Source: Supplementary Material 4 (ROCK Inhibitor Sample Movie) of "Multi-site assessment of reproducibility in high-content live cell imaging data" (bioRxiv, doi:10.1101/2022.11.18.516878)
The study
Several laboratories film migrating HT1080 human fibrosarcoma cells with one shared protocol, cell line and key reagents, and measure how much cell shape and movement data vary between laboratories, persons, experiments, replicates, cells and time points.

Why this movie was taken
It is the sample movie for the treated condition of the 2D assay; a separate sample movie covers the untreated control. Cells stably express LifeAct-mCherry (actin, presumably the red signal) and H2B-EGFP (nuclei, presumably the green signal, yellow where it overlaps red). They were seeded sparsely in serum-free medium on collagen I-coated imaging wells about 2.5 h beforehand. Medium with the ROCK inhibitor Y27632 (15 µM final) was added before imaging began, so there is no untreated period in the movie. Single panel, 20x objective; the protocol uses stitched 5 × 5 tiles. 73 frames, 5 min apart, 0 to 360 min by the printed clock. Scale bar 200 µm. The laboratory that recorded it is not stated.

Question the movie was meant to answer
How do the shape and movement of individual cells behave over 6 h in the presence of ROCK inhibitor?

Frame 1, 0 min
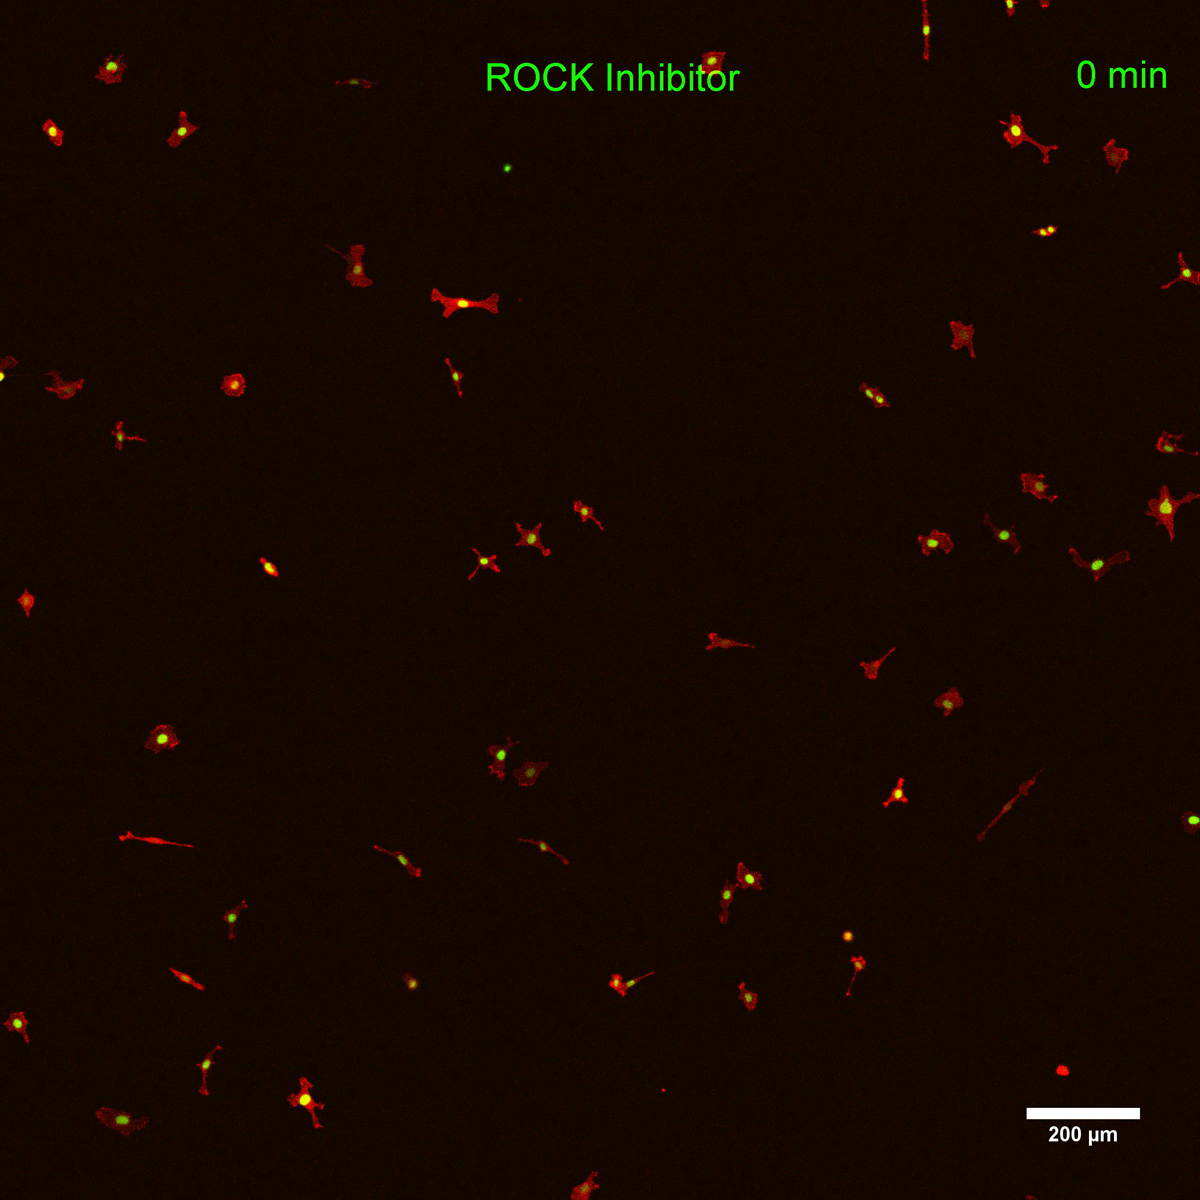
HT1080 fibrosarcoma cells crawl as individuals: Rac- and Arp2/3-driven actin polymerisation pushes protrusions forward, integrins grip the collagen I, and myosin II pulls the body and tail along. ROCK normally sustains that contraction by promoting myosin light-chain phosphorylation, directly and by restraining its phosphatase, and it stabilises F-actin through LIM kinase and cofilin. Y27632 blocks ROCK, so the experiment asks how cells shape themselves and move when protrusion continues but contraction is weakened. LifeAct-mCherry reports actin-rich cell outlines and H2B-EGFP the nuclei, which allows each cell to be tracked.

About 2.5 h after seeding, most cells have attached and spread, and they sit far enough apart that few touch. Their shapes already vary widely. Some are compact with ruffled margins, many send out two to four arms with broadened ends, and a few are spindles more than 100 µm long. Branched arms and thin tails fit weak cortical tension and poor tail retraction, as known from other ROCK-inhibited cells. However, HT1080 cells also elongate untreated, and with no pre-drug frame this image cannot assign the shapes to the drug. A few small, round cells are probably poorly attached, dividing or dying. Reporter brightness differs between cells, probably through expression level, so it does not measure actin content. Movement cannot yet be judged.

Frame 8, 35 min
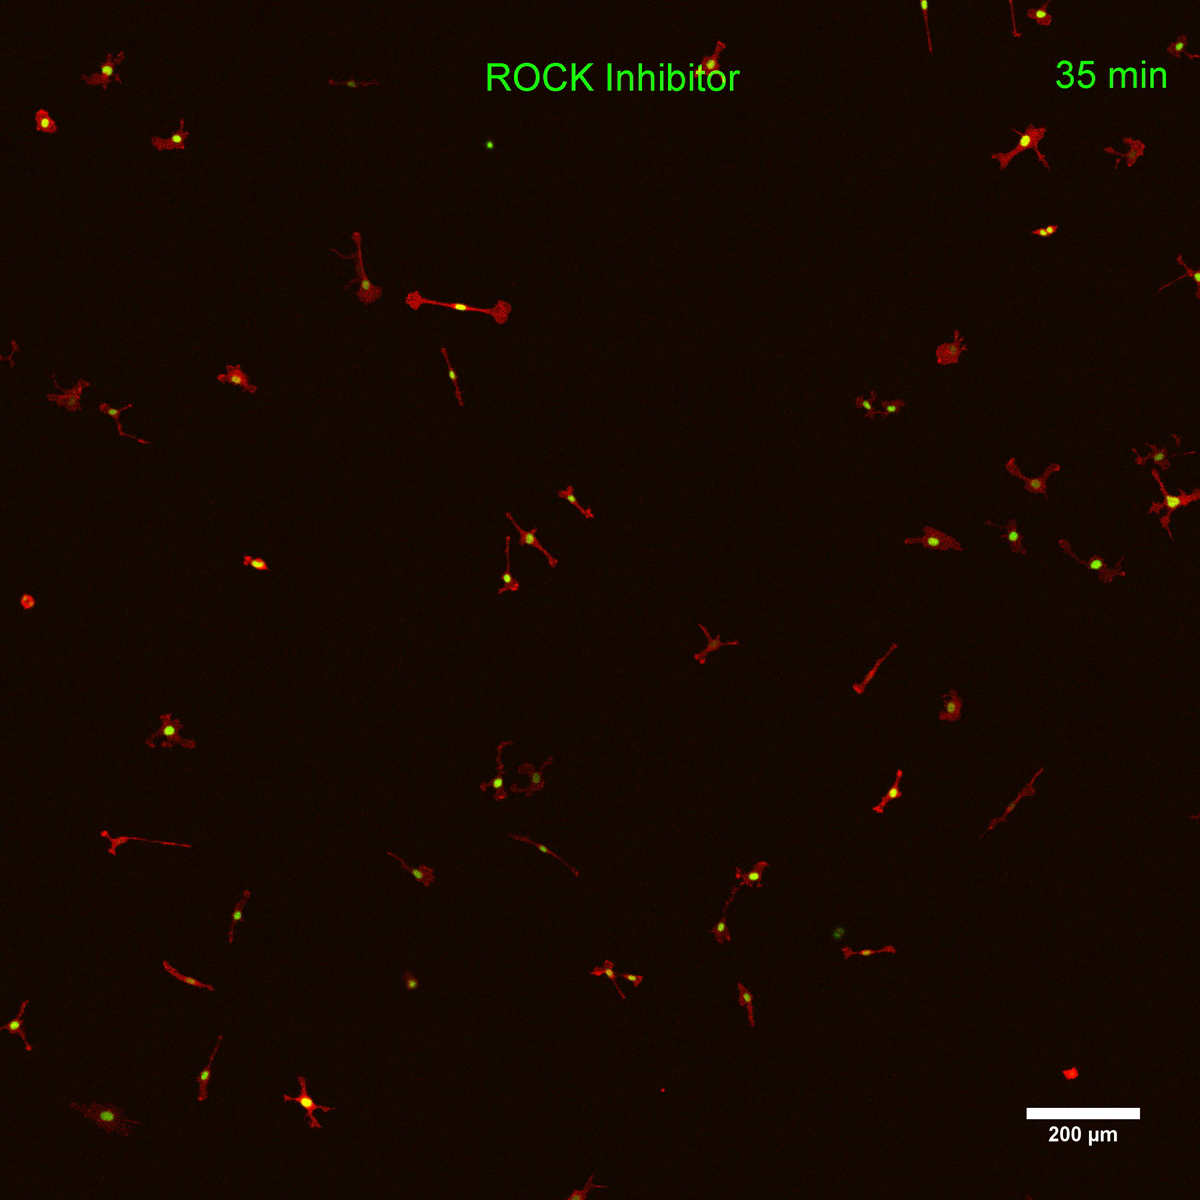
Protrusion is outrunning retraction and body movement in many cells, as expected when actin polymerisation continues but ROCK-driven contraction is weak. The clearest case is a bright cell whose two actin-rich ends advance in opposite directions: it lengthens from about 120 to 185 µm and its middle thins to a thread, while its nucleus barely moves. Neither end wins, probably because weak contraction lets both stay attached. Other cells switch form: a disc-shaped cell breaks its margin into lobes, and another compact cell grows three arms, so these shapes are passing states rather than fixed types.

Some cells still travel. One moves its nucleus about 55 µm from its neighbour, trailing a long, thin process, so the remaining contraction, or protrusive pull alone, can carry the body. Two closely paired nuclei also separate as their cells spread apart, possibly recent daughters.

Mitosis is already running. A small cell rounds up, its H2B forms a bar, probably a metaphase plate, at 25-30 min, and by 35 min the bar has become two masses, so chromosomes still segregate.

One round cell loses its LifeAct signal within 10 min, leaving dim H2B, which suggests death by membrane rupture. Without the control, none of this can be assigned to Y27632.

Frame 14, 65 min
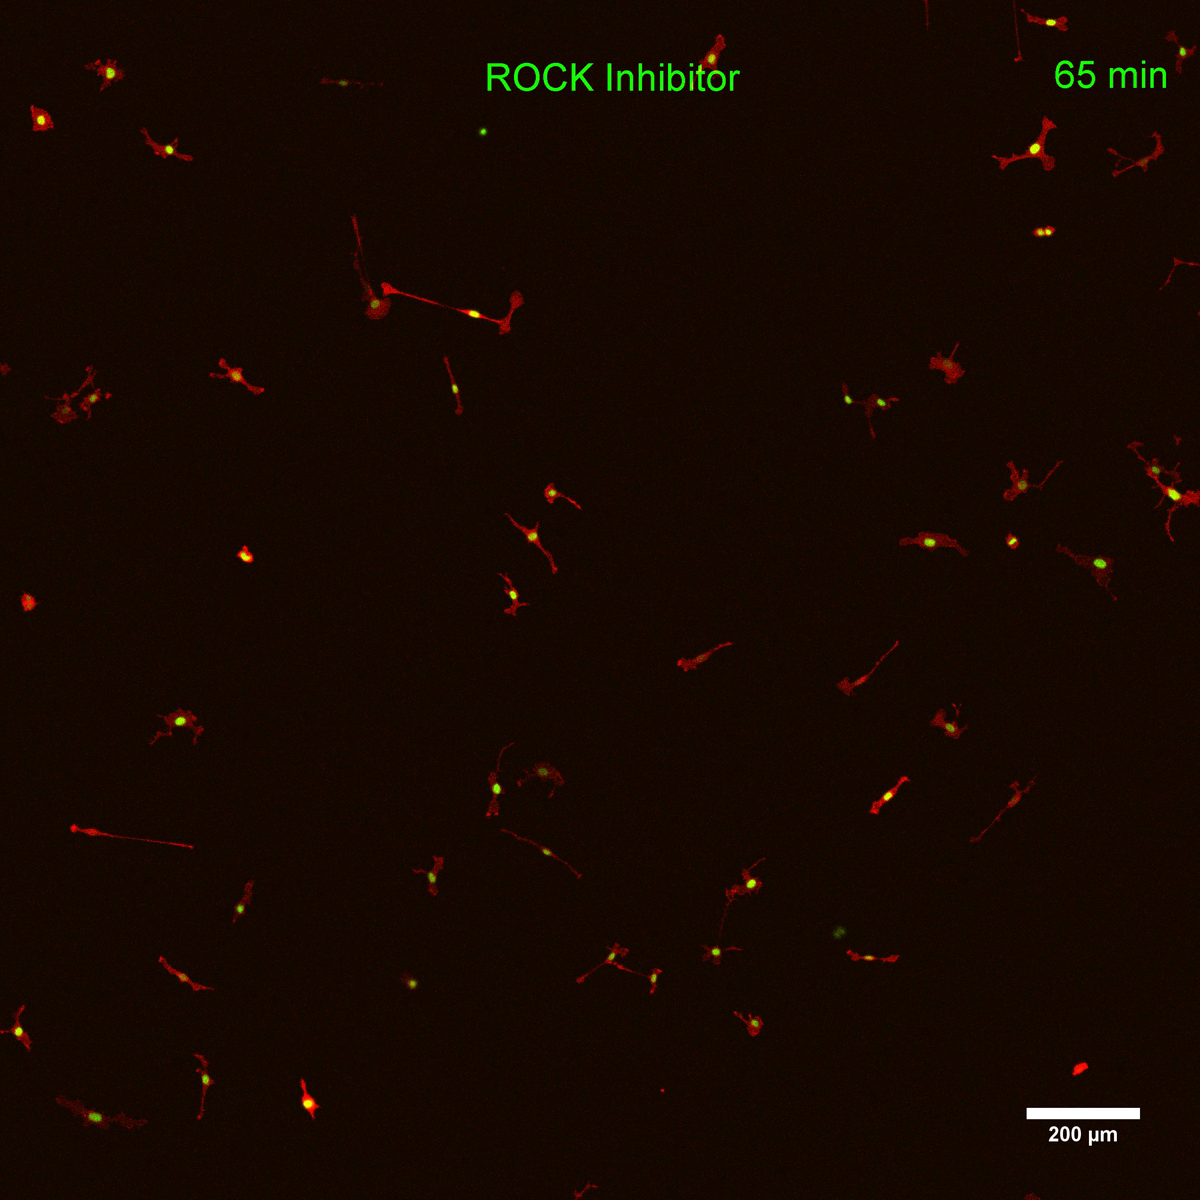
Tail release emerges as the slow, irregular step of migration: fronts advance steadily while rears either hold or let go suddenly. One cell moves its nucleus about 40 µm toward a neighbour while its tail, about 100 µm long, stays anchored until 60 min; it is gone by 65 min, so probably adhesion failure let it recoil. Another cell's front advances about 60 µm with its tail tip fixed, drawing it out past 200 µm. Yet a bright four-armed cell pulls in most of its arms and becomes a short spindle, so retraction is not abolished, perhaps through residual ROCK activity or other kinases that phosphorylate myosin light chain.

The double-ended cell stretches to about 230 µm, but its nucleus now shifts about 25 µm toward the end that is broadening and branching, so the earlier stalemate may be breaking.

One spread cell has rounded up around a bar-like H2B signal, probably a metaphase plate, suggesting mitotic rounding still works here.

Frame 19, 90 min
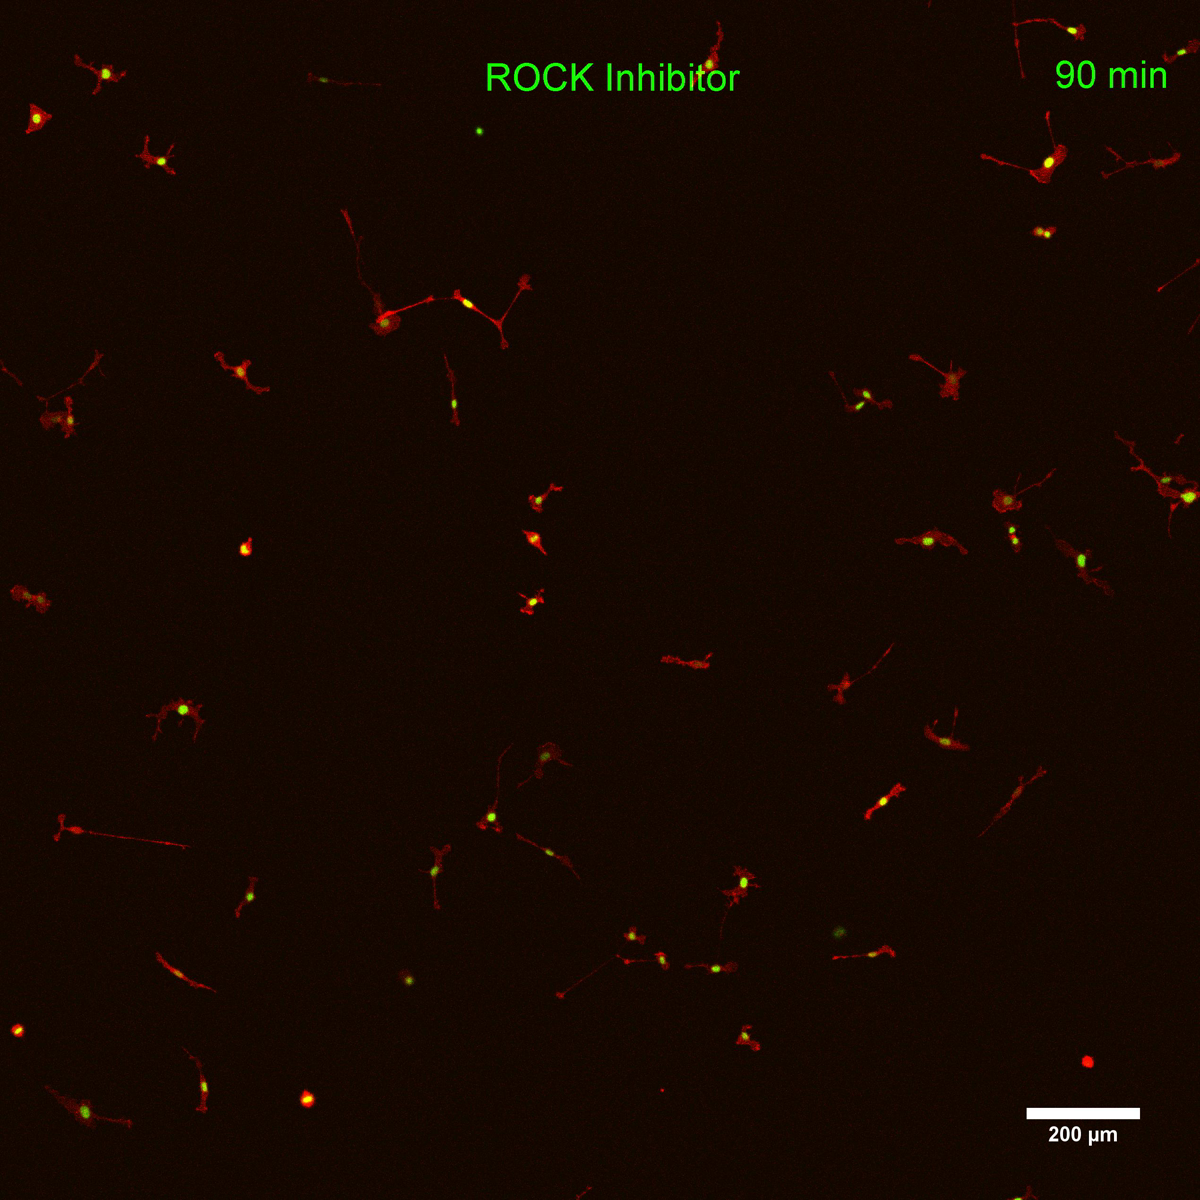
Cell division is running alongside migration, and it shows that the inhibited cells can still change shape fully when mitosis demands it. The cell with the metaphase-like plate separates its H2B into two masses by 75 min, and by 90 min they lie about 20 µm apart. Whether its cytokinesis finishes is not resolved; elsewhere, ROCK inhibition slows furrowing but often does not block it, probably because other Rho effectors, such as citron kinase, contribute. The pair whose H2B separated by 35 min was still compact at 65 min and has now spread broad lobes, its nuclei side by side. Two other cells lose their arms and become bright spheres with condensed H2B, probably entering mitosis.

Crawling remains front-driven: one cell carries its nucleus about 60 µm and leaves a thin process anchored behind it. A 130 µm spindle shortens to about 60 µm, mostly in the last 10 min, so strong retraction persists; early mitotic rounding is possible.

The double-ended cell's stalemate has not broken as I suggested: its nucleus shifts back and sideways, the body bends, and its far end forks.

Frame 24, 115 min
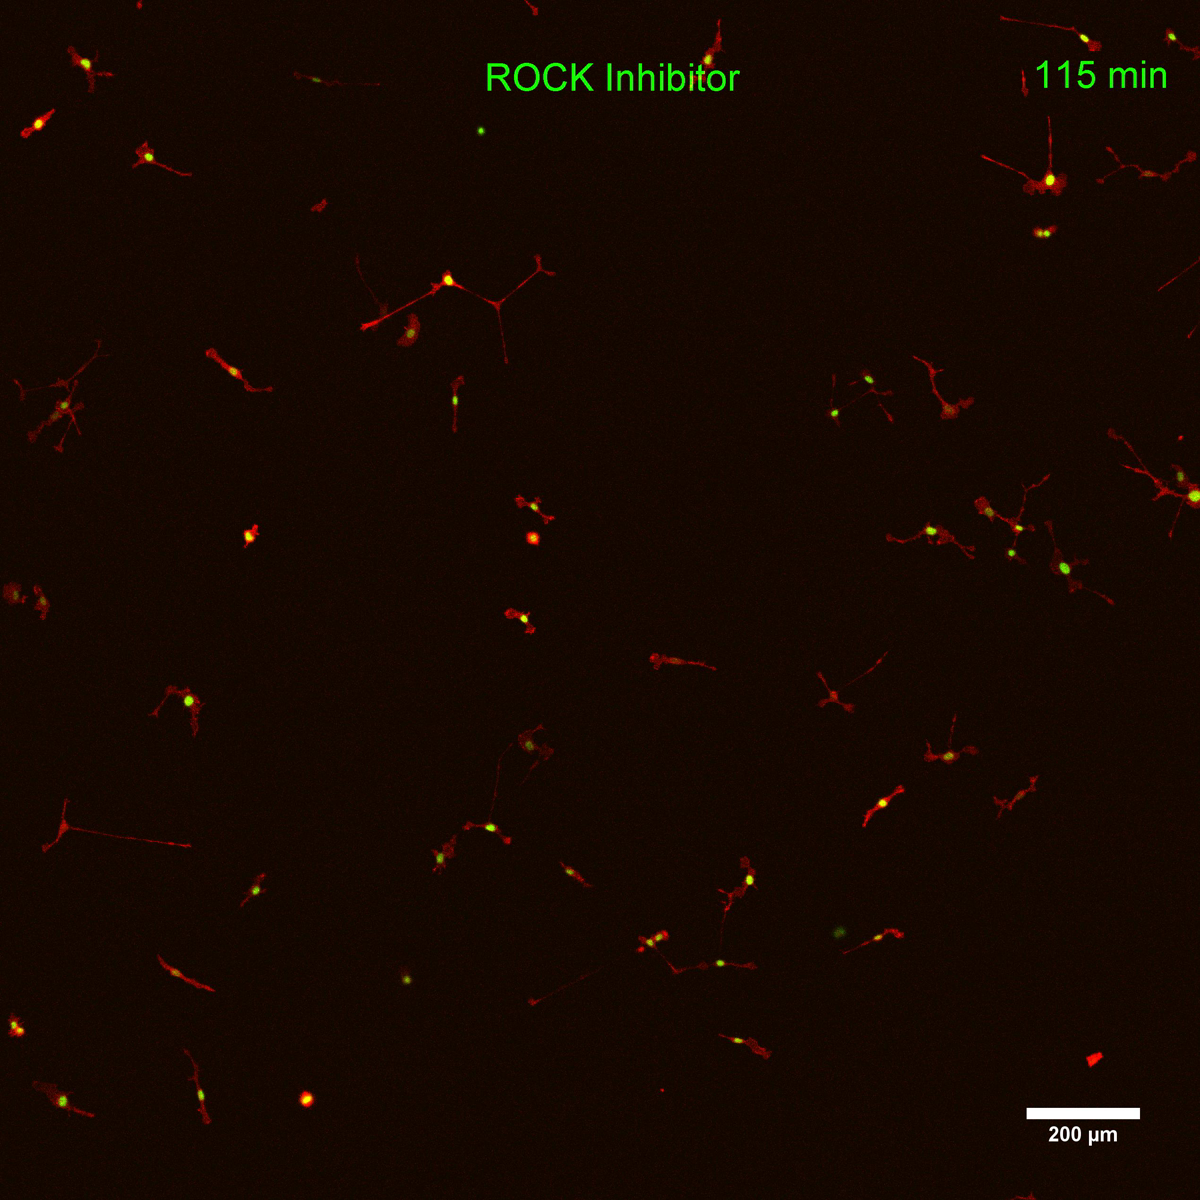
Some tails now fail by breaking rather than by letting go of the collagen. As one weakly labelled cell is carried about 50 µm onward, its long tail parts near the tip between 95 and 105 min, and the tip, with LifeAct but no H2B, becomes a compact fragment that moves about 20-40 µm away. The remaining stalk shortens by about 25 µm from its broken end but stays anchored, and by 115 min the nucleated body is pulling clear of its base as well, so one cell sheds two pieces of its rear. A second cell's distal process loses visible connection to its body as its tip advances about 50 µm outward. Polymerising actin can probably drive such pieces without a nucleus, as in crawling keratocyte fragments, although recoil or an unseen thin tether remains possible.

The double-ended cell still finds no winner: its arms span over 300 µm, and its nucleus shifts about 50 µm to a bend between them. Yet a spindle shortens from about 165 to 85 µm, so retraction persists.

Mitosis continues: one rounded cell separates its H2B into two masses, another stays round, and a third newly rounds up. One nuclear pair draws about 85 µm apart, suggesting neighbours or daughters that can migrate independently.

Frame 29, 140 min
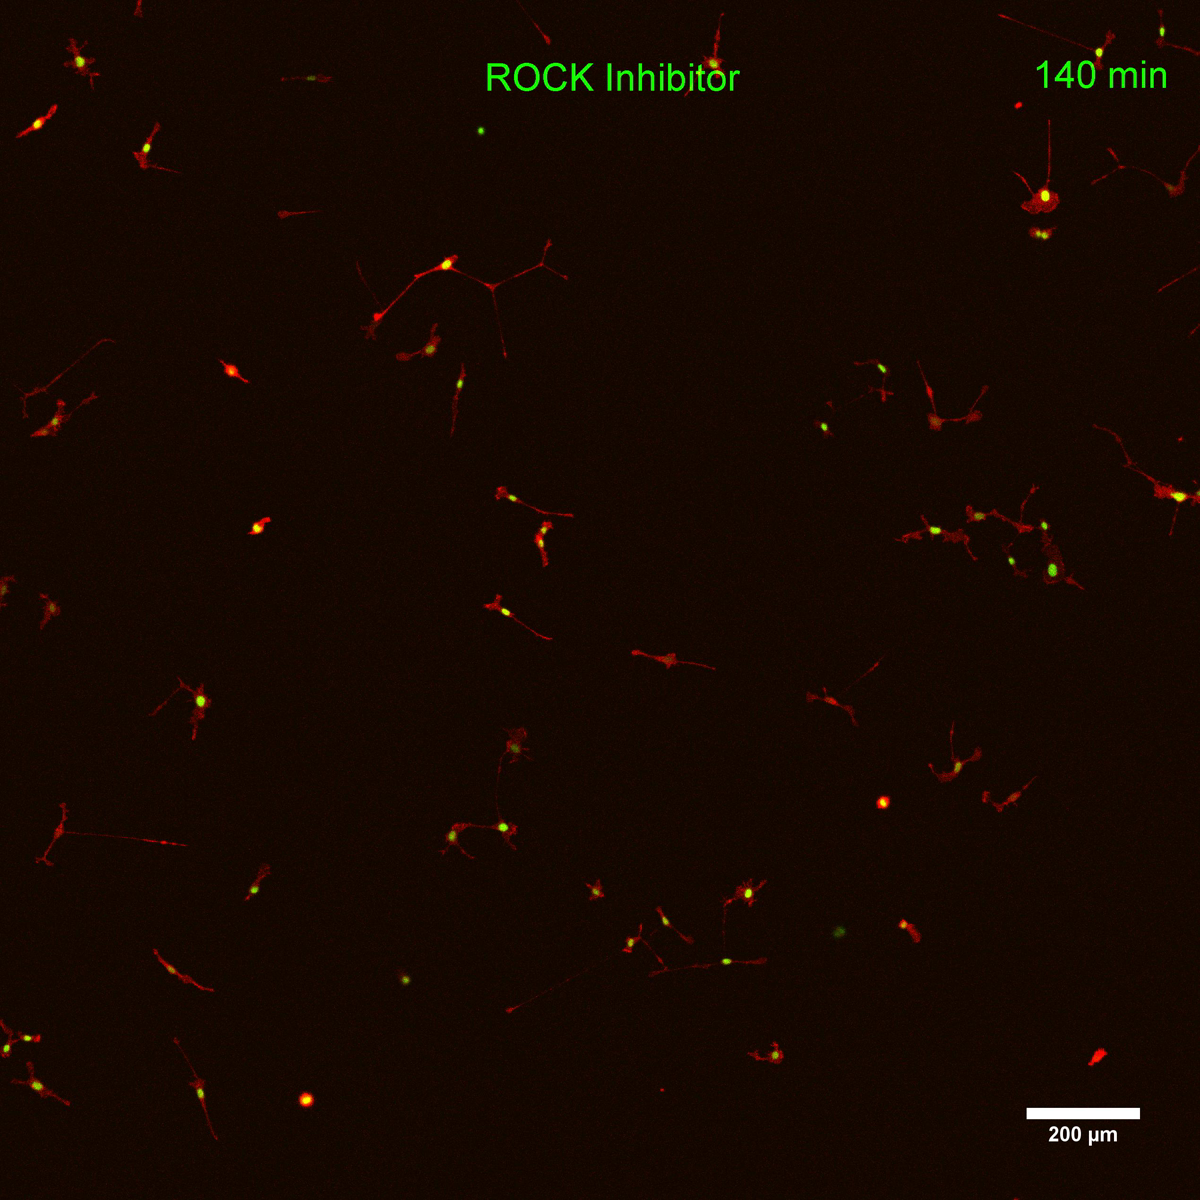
Mitosis now runs through to independent daughters, so cytokinesis probably does finish in some cells, which was unresolved before. A rounded cell splits its H2B into two masses within 5 min, and by 140 min both daughters have put out actin-rich protrusions at opposite ends. The daughters whose H2B separated by 75 min draw their nuclei from about 45 to 85 µm apart, each with its own arms. Daughters' crawling may help sever the bridge where the contractile ring is weak; in human fibroblasts whose abscission has stalled, such traction alone can rupture it [PMC5823655]. A thin bridge could still escape detection here. Not all progress: one bright sphere stays round throughout. Two spindles shorten, one to a sphere, probably entering mitosis.

Tail release stays abrupt: one cell about 115 µm long collapses to about 45 µm between 135 and 140 min. Two other cells instead lengthen to about 130 µm as both ends extend.

An actin-rich piece without visible H2B draws out a leading end and thin tail over 25 min, which suits crawling better than recoil.

